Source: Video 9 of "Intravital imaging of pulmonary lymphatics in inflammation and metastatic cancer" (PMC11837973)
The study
The authors use a small suction-stabilised window to film collecting lymphatics and the cuff spaces around pulmonary veins in the lungs of living, anaesthetised, mechanically ventilated mice, and study lymph flow and leukocyte traffic.

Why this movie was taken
It is part of the tests of drugs acting on chemokine receptors. Mice were given LPS into the lungs to cause acute inflammation; 18 h later they received navarixin (5 mg/kg by mouth), a small-molecule negative allosteric modulator of Ccr7, Cxcr1 and Cxcr2, or vehicle. Imaging was at 24 h after LPS. Red marks cell membranes (apparently the Rosa26 mTmG reporter). Clips play in sequence, labelled "LPS + vehicle control" and "LPS + navarixin", with more than one navarixin example; the printed clock seems to restart with each clip. Each is a single-plane 2D scan, field about 344 µm wide, probably 7.7 frames per second. Scale bar 50 µm. Anatomical structures are not labelled.

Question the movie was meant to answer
Does navarixin given after the onset of inflammation affect leukocyte flow within lung lymphatics, compared with vehicle?

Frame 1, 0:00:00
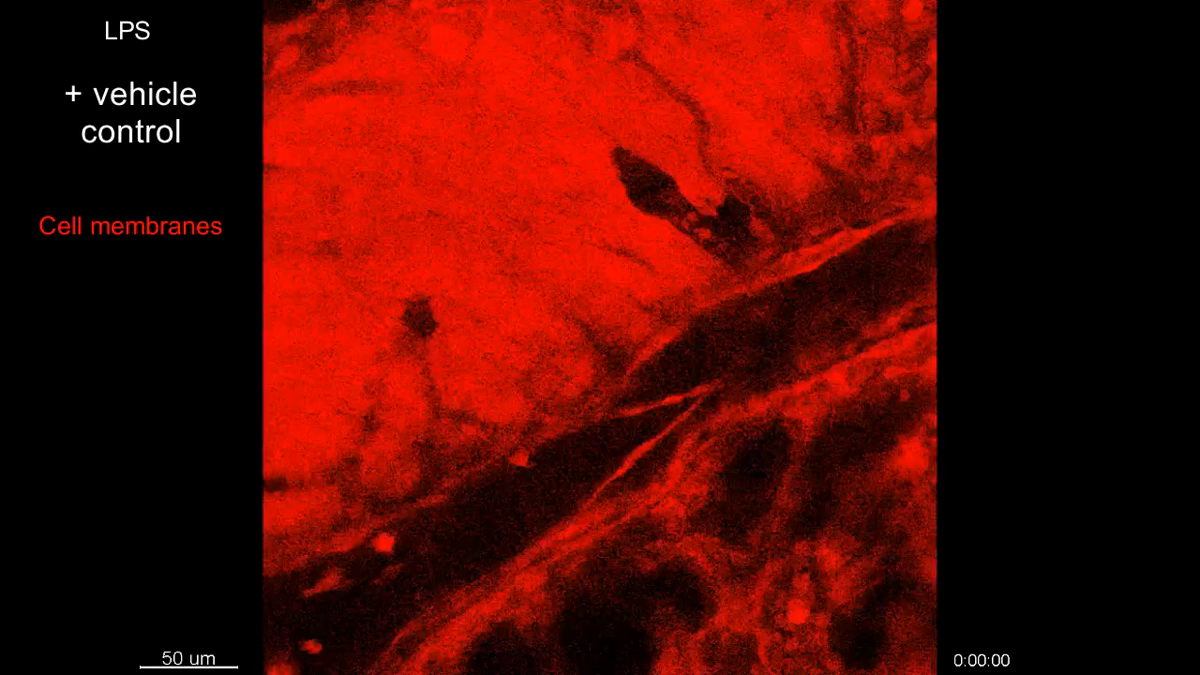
This is a collecting lymphatic in an inflamed, ventilated lung, with a bright expanse of tissue on one side, probably the wall of a pulmonary vein with its cardiac-type muscle sleeve, and air-filled alveoli, dark between membrane-rich septa, on the other. The membrane reporter outlines cells, so the lymph itself stays dark, filling a lumen roughly 40 µm wide. Two thin endothelial leaflets converge within it as a one-way valve. Such leaflets normally point downstream, so lymph should travel from their wall attachments toward their tips, and back-pressure should close them. Lung collectors are known to have little smooth muscle, so breathing probably supplies much of the drive.

LPS recruits leukocytes, some of which leave through lymph. Ccr7 guides dendritic cells and T cells into lymphatics, whereas Cxcr1 and Cxcr2 mainly serve neutrophils. Navarixin, given once inflammation is established, tests whether these receptors sustain that traffic; this vehicle clip is the baseline.

A few compact, labelled bodies about 10 µm across, probably leukocytes, lie in or along the lumen upstream of the valve, with none obvious just beyond it. The leaflet tips nearly meet, so the valve looks closed or barely open in this plane. One frame cannot show whether lymph or cells are moving.

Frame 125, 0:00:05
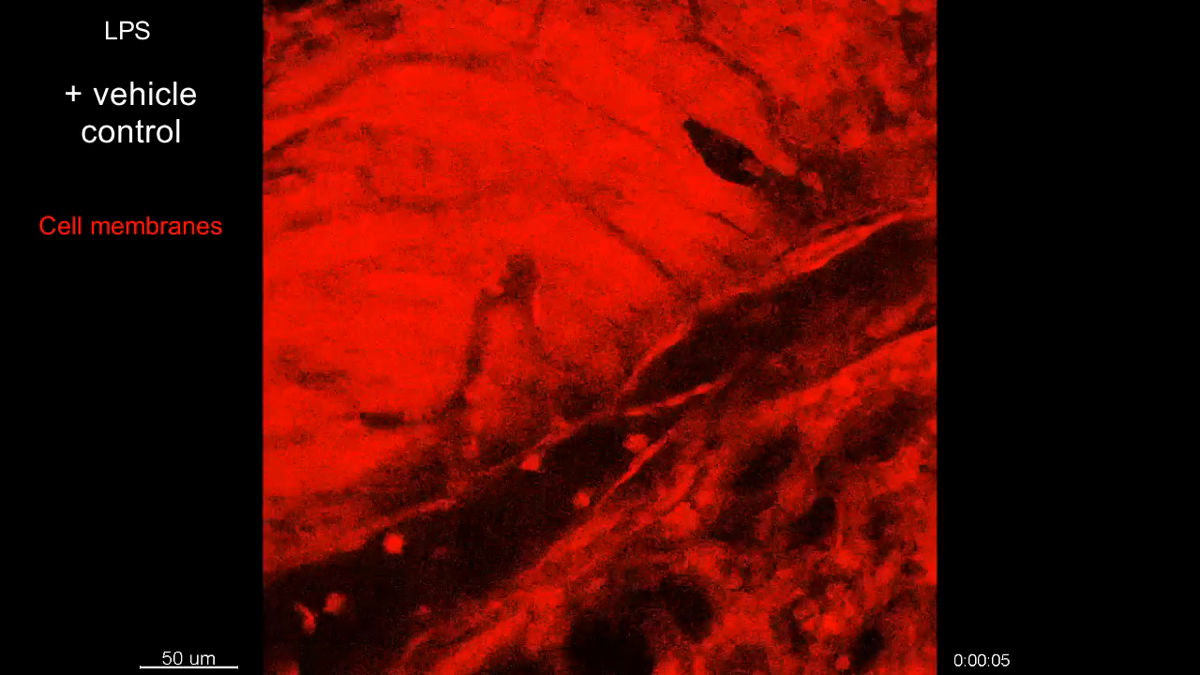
Lymph is carrying leukocytes forward through this vehicle-treated collector, so traffic continues at 24 h of inflammation. Free cells advance toward the valve in steps: one covers roughly 90 µm during the first second, slipping back about 10 µm between surges. That is far too fast for crawling (micrometres per minute), so pulsing lymph must move them. At about 2 s a small body lies at the leaflet edge and another, probably the same one, appears about 50 µm beyond; at 3 s a thin, stretched body leaves the tips and travels downstream. Two cells now lie in the valve funnel. At least two others keep their places along the vein-side wall throughout, probably adherent to lymphatic endothelium, so the lumen holds both drifting and retained cells.

The leaflets meet and part repeatedly, about every half second, so the valve is cycling with pressure rather than closing once. The neighbouring muscle-like tissue shifts by tens of micrometres at a similar rhythm, about 1.8 times per second, while the lymphatic wall moves less. A ventilator would produce such a rhythm, and in another inflamed lung from this study stopping the ventilator stilled both tissue and valve, so breathing is the probable pump.

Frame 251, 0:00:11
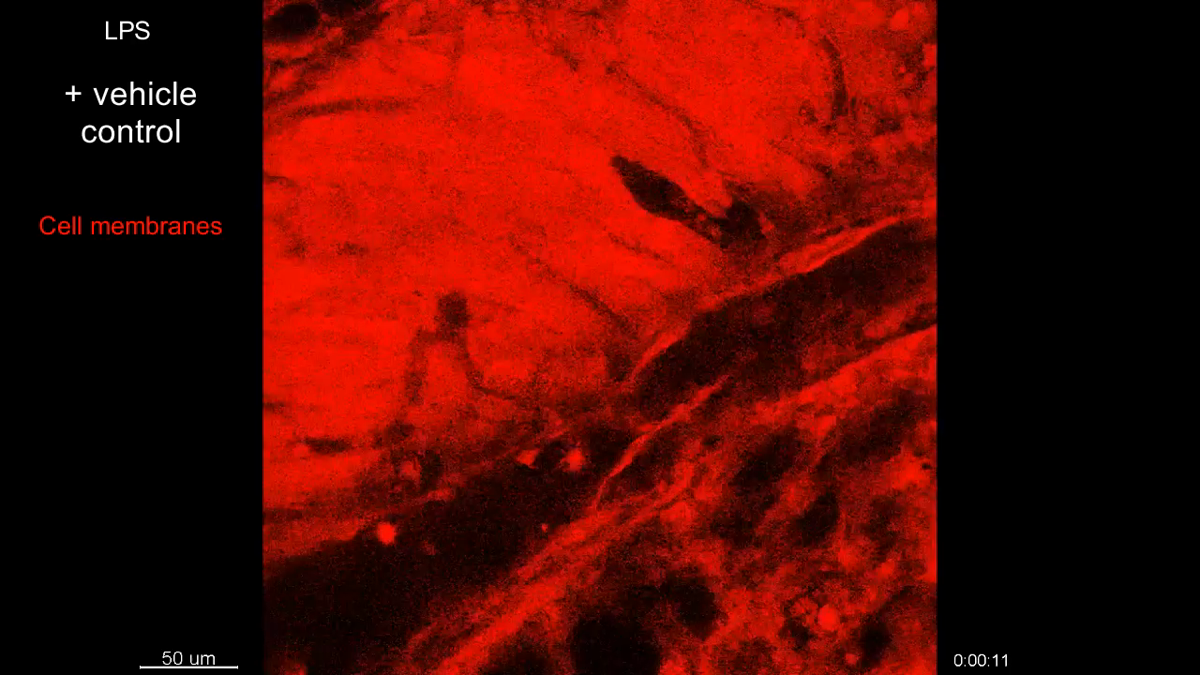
Lymph delivers leukocytes through the valve, and the crossing itself is now visible. At about 5.7 s a compact cell lies between the leaflet tips; in the next view the gap is clear and a similar cell lies about 50 µm beyond it. At about 8 s another sits between the tips with one just past them, and by 9 s a cell is well downstream while another waits in the funnel. Flow is therefore forward. Up to about seven free cells crowd the upstream lumen at about 6–7 s, but almost none remain by 10–11 s, so cells arrive in bursts rather than a steady stream, although some may leave the optical plane.

The leaflets keep closing and reopening about every half second, as expected of a valve that opens when upstream pressure exceeds downstream pressure and shuts when it reverses. Cells surge while the leaflets are apart and stall or slip back when they meet. At 11 s the vein-side leaflet is folded steeply against its partner, a closed state rather than a lost leaflet. The muscle sleeve shifts at a similar rhythm, which fits one respiratory drive for both.

The two cells on the vein-side wall hold their places despite this flow, supporting adhesion to the endothelium.

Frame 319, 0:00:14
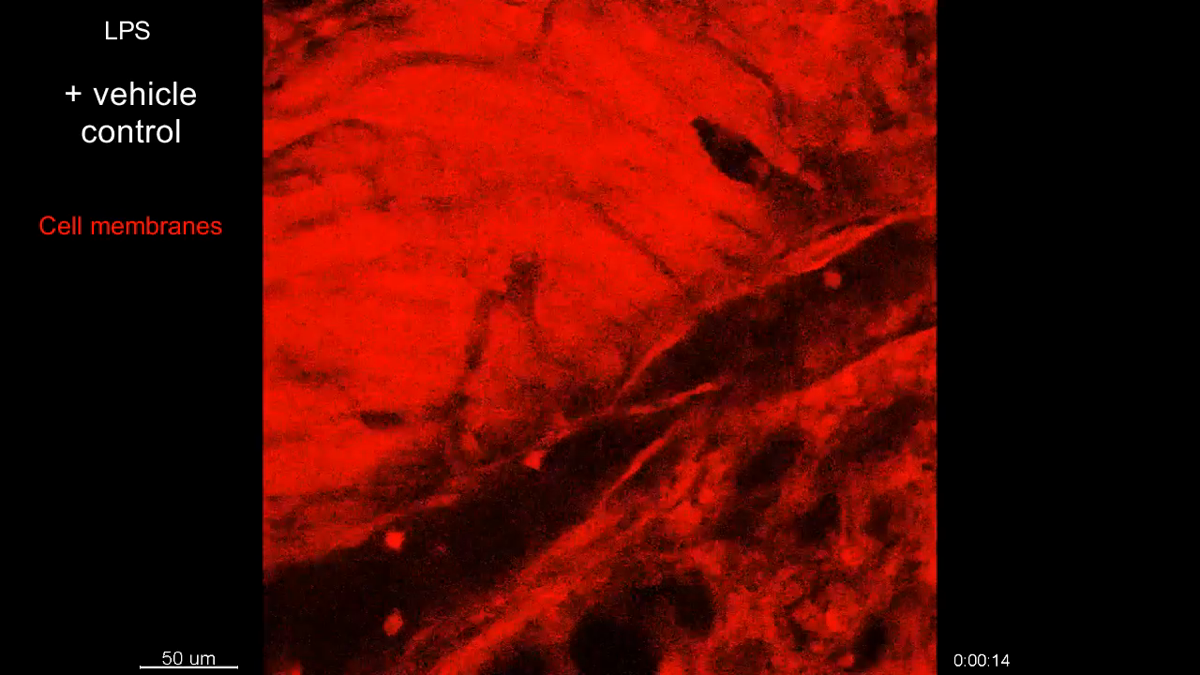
Lymph now carries a leukocyte through the downstream segment in pulses. The cell is faint in the pocket behind the vein-side leaflet at about 11 s, brightens as it comes into the plane, then moves away from the valve, covering about 70 µm between 12 and 14 s, or nearly 30 µm/s net. It does not glide: it jumps about 10–15 µm, then pauses or slips back by up to 10 µm, with forward jumps tending to fall when the leaflets are apart. This is what a one-way valve should do with oscillating pressure: pass the forward stroke and limit, but not abolish, the backward one. The cell last seen in the funnel has gone and may be this one, though its passage was not caught.

A thin, stretched body also pulls away from the leaflet tips at about 11.5 s and drifts downstream, possibly a cell or fragment deformed by the narrow gap. A new free cell entering far upstream advances roughly 30 µm in the last second. Otherwise the upstream lumen is nearly empty of free cells, so the burst has passed. The two wall cells still hold their places.

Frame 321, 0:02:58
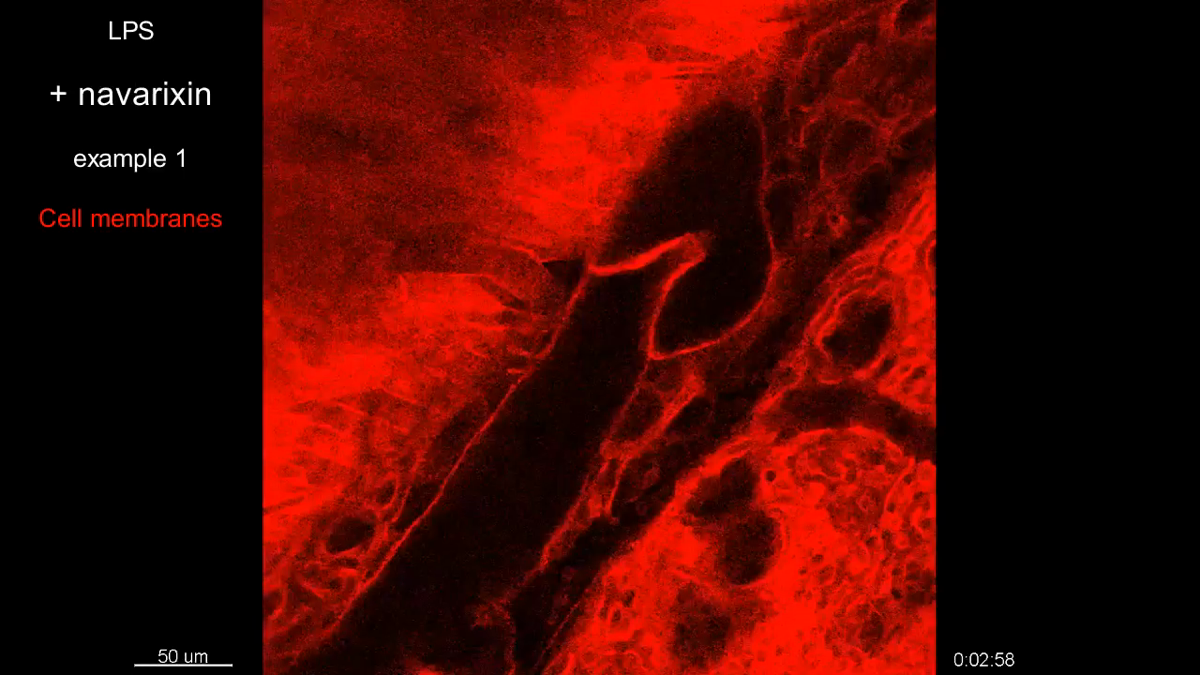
The movie has moved to a navarixin-treated lung, so differences from the vehicle clip compare two vessels and do not show one vessel changing. This collector's lumen, roughly 55 µm wide upstream of its valve, contains no clear free or wall-held leukocytes, although the leaflet tips end in a blurred swelling that could hide a cell lodged between them. An empty lumen fits less leukocyte entry about 6 h after dosing. Cxcr1/2 blockade could limit neutrophils; Ccr7 blockade would limit dendritic cells and T cells, although navarixin competed only weakly at human CCR7 in a cell assay (PMC6709783). However, vehicle cells arrived in bursts, so one empty moment cannot establish reduced traffic.

The lymphatic itself is well filled and intact. Its leaflets meet or nearly meet at their tips, and the airspace-side leaflet bows upstream around a rounded, distended sinus, as expected if downstream pressure is holding the valve shut. Collapse therefore does not explain the missing cells, though stalled flow could. The neighbouring parenchyma is crowded with small cell outlines, possibly including leukocytes, suggesting that inflammation persists outside the lymphatic.

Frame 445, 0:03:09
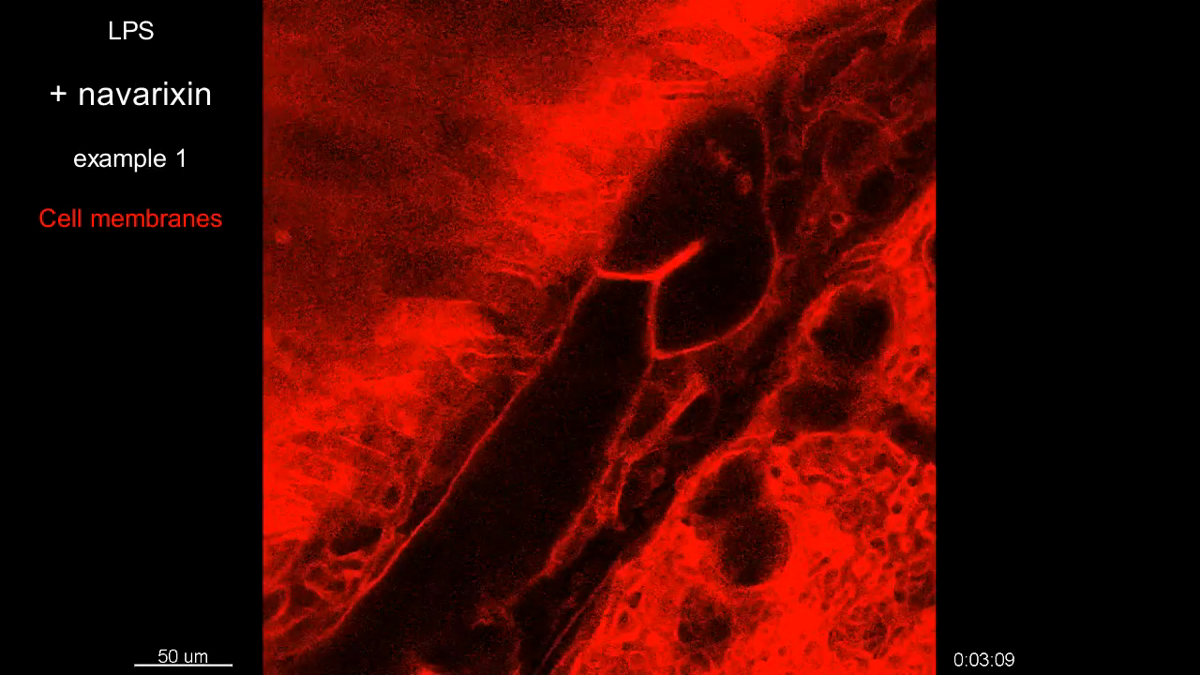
The navarixin-treated valve is passing a few leukocytes even though its leaflets stay in contact in this plane. A swelling sits at the leaflet tips until about 2:59; at about 3:00 ragged, cell-sized material trails out from exactly that point and pulls free into the sinus by 3:01. Cells were probably squeezed between the leaflets, with any opening outside the plane. A smeared body also touches the upstream face of the valve at 2:58–2:59, but the upstream lumen is otherwise empty, so supply is sparse.

The cluster drifts roughly 40 µm downstream by 3:05, then lingers, resolving into two bodies by 3:09. It swings back and forth within each second while gaining only a few micrometres per second, slower than the cell beyond the vehicle valve. Weak net flow on top of respiratory sloshing would explain this. Sparse supply would fit reduced entry, but slow flow could also limit arrivals.

The leaflets alternate, within a second and throughout, between contact near the tips only and contact over about 30 µm. The cleft beside the valve base opens and closes about 1.8 times per second, a breathing rhythm, so breathing probably contributes to loading the valve through pressure or stretch, although a focal shift could contribute. The valve is mobile rather than locked shut.

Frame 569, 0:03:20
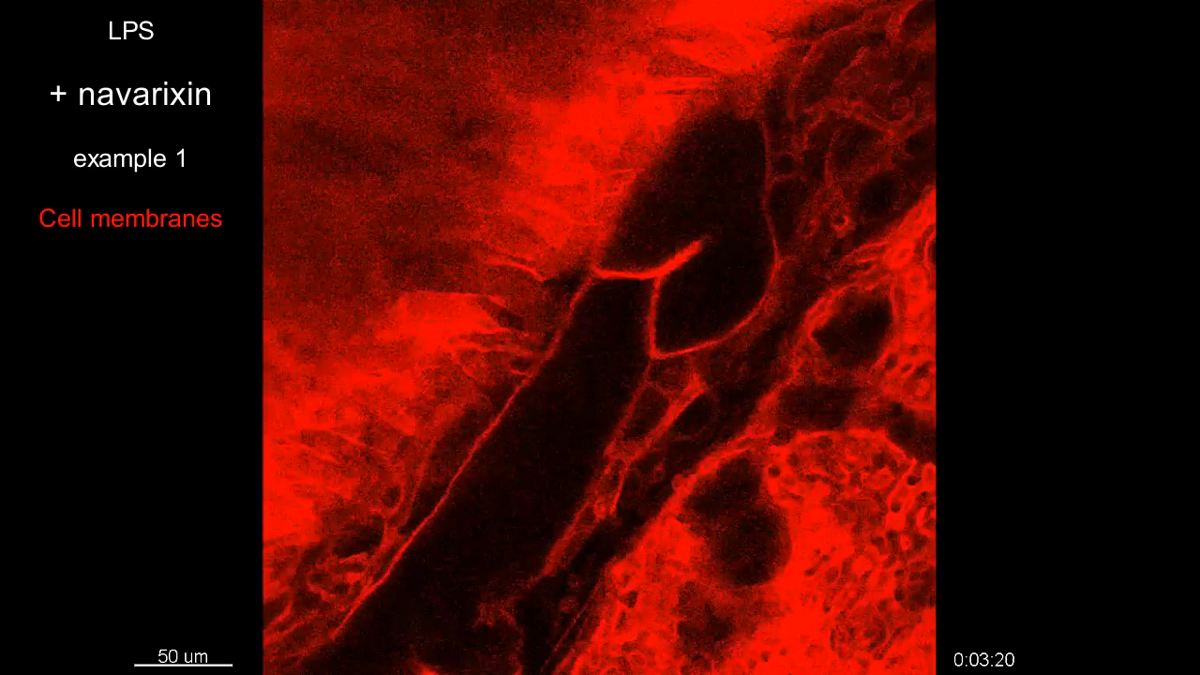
Lymph in this navarixin-treated collector is barely advancing, and its sinus empties without visible resupply. Of the two bodies last seen beyond the valve, the fuzzier one flits in and out of view and is lost by about 3:13. The other, a rounded cell probably a leukocyte, edges downstream by roughly 20–25 µm between 3:09 and 3:16, about 3 µm/s net, roughly tenfold slower than the cell in the vehicle vessel. It also swings back and forth by some 10–15 µm, so most of its motion is sloshing rather than transport. It is still clear near the sinus's far end at 3:18 and only intermittently visible there by 3:19–3:20, slipping downstream or out of plane.

The leaflets stay in contact in every view and keep alternating, within a second, between long contact and contact near the tips only. Short contact tends to coincide with an open cleft in the sleeve beside the valve, so respiratory movement probably unloads and reloads the valve without clearly opening it here. With no cells arriving upstream, reduced entry remains plausible, but a mostly closed valve and slow lymph could equally explain the scarcity.

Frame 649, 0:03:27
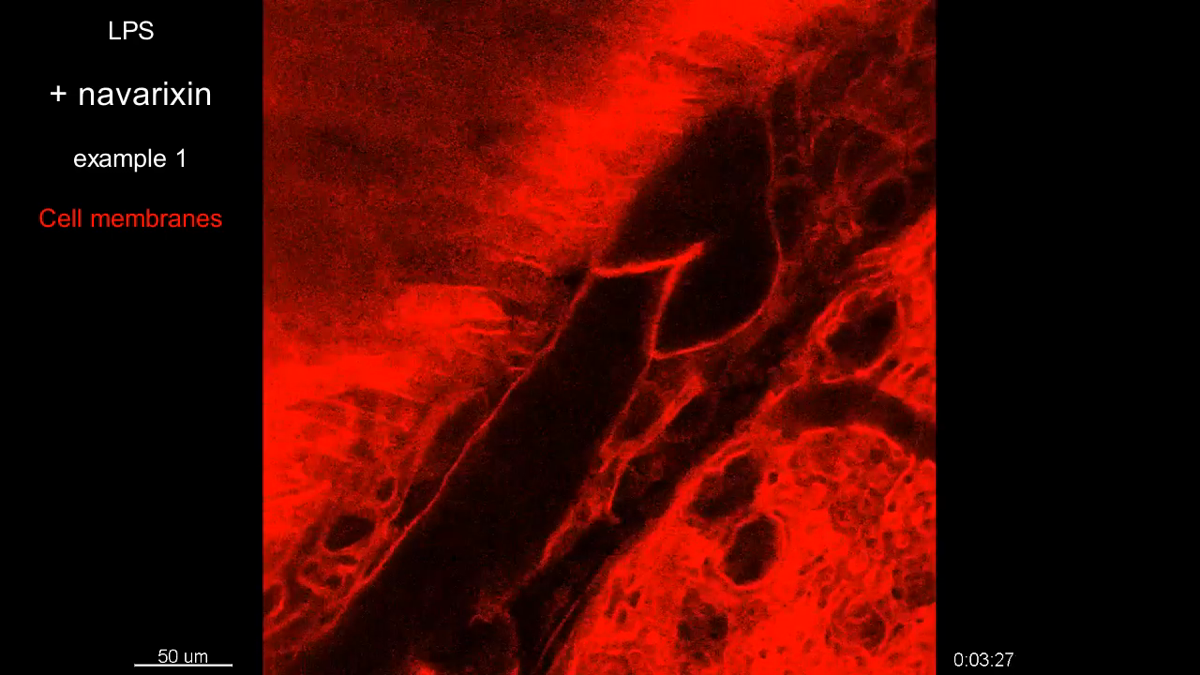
Lymph in this navarixin-treated collector is now delivering no visible leukocytes. The upstream lumen and the body of the sinus are free of clear cells from 3:20 to 3:27, apart from faint flecks at the sinus's far end early on, and no cell lies on the leaflets. With nothing drifting in the dark lymph, this stretch cannot show whether fluid is moving at all, so reduced cell entry and stalled flow remain equally possible.

The valve stays shut in this plane but is never still. As before, the leaflets switch within a second between contact over about 30 µm and contact over perhaps a third of that, with no lasting change of load by 3:27. The cleft beside the valve base and the alveolar outlines change at the breathing rhythm, and the leaflets follow both loosely, so lung inflation and sleeve movement cannot be separated as causes, and tissue sliding through the focal plane could mimic part of the change. The filled, wide sinus still fits downstream pressure holding the valve closed. Continued valve motion with no cells passing shows that valve motion alone says little about leukocyte transport.

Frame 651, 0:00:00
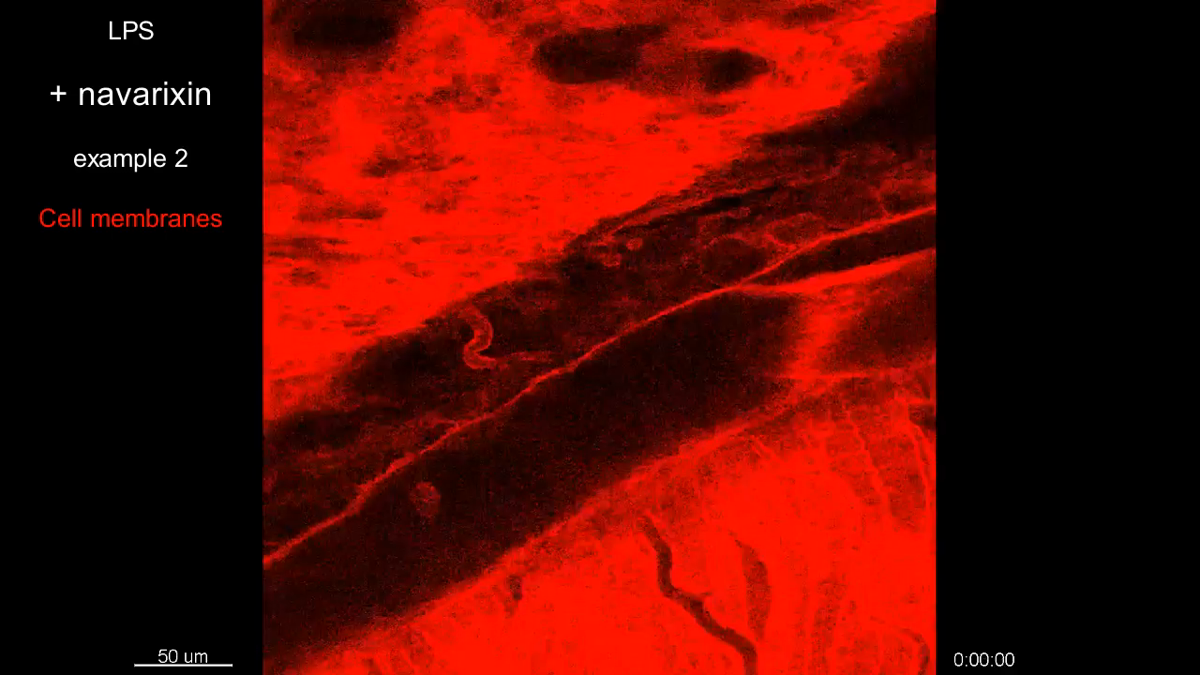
The movie now shows a second navarixin-treated lung, so this is a new vessel at a restarted clock, not a later state of the last one. This collector is also well filled, roughly 50–60 µm wide, and holds one clear leukocyte-like cell, about 15–20 µm across, apparently free in the lymph near one wall. So leukocytes are not wholly absent from lymph under navarixin. Both treated vessels look sparse beside the crowded moments of the vehicle clip, which fits reduced entry, but bursty arrivals make a single moment weak evidence.

A thin leaflet separates from the lymphatic wall, leaving a narrow pocket behind it, and a hazy band crosses the lumen nearby, probably valve tissue cut obliquely. If so, lymph should run from the cell toward the valve, whose state is unreadable here. Beside the collector lies a loose, dark space with scattered cell outlines and a sinuous tube-like profile, possibly a capillary. This is probably the perivenous cuff, perhaps widened by inflammatory oedema. Flow cannot yet be judged.

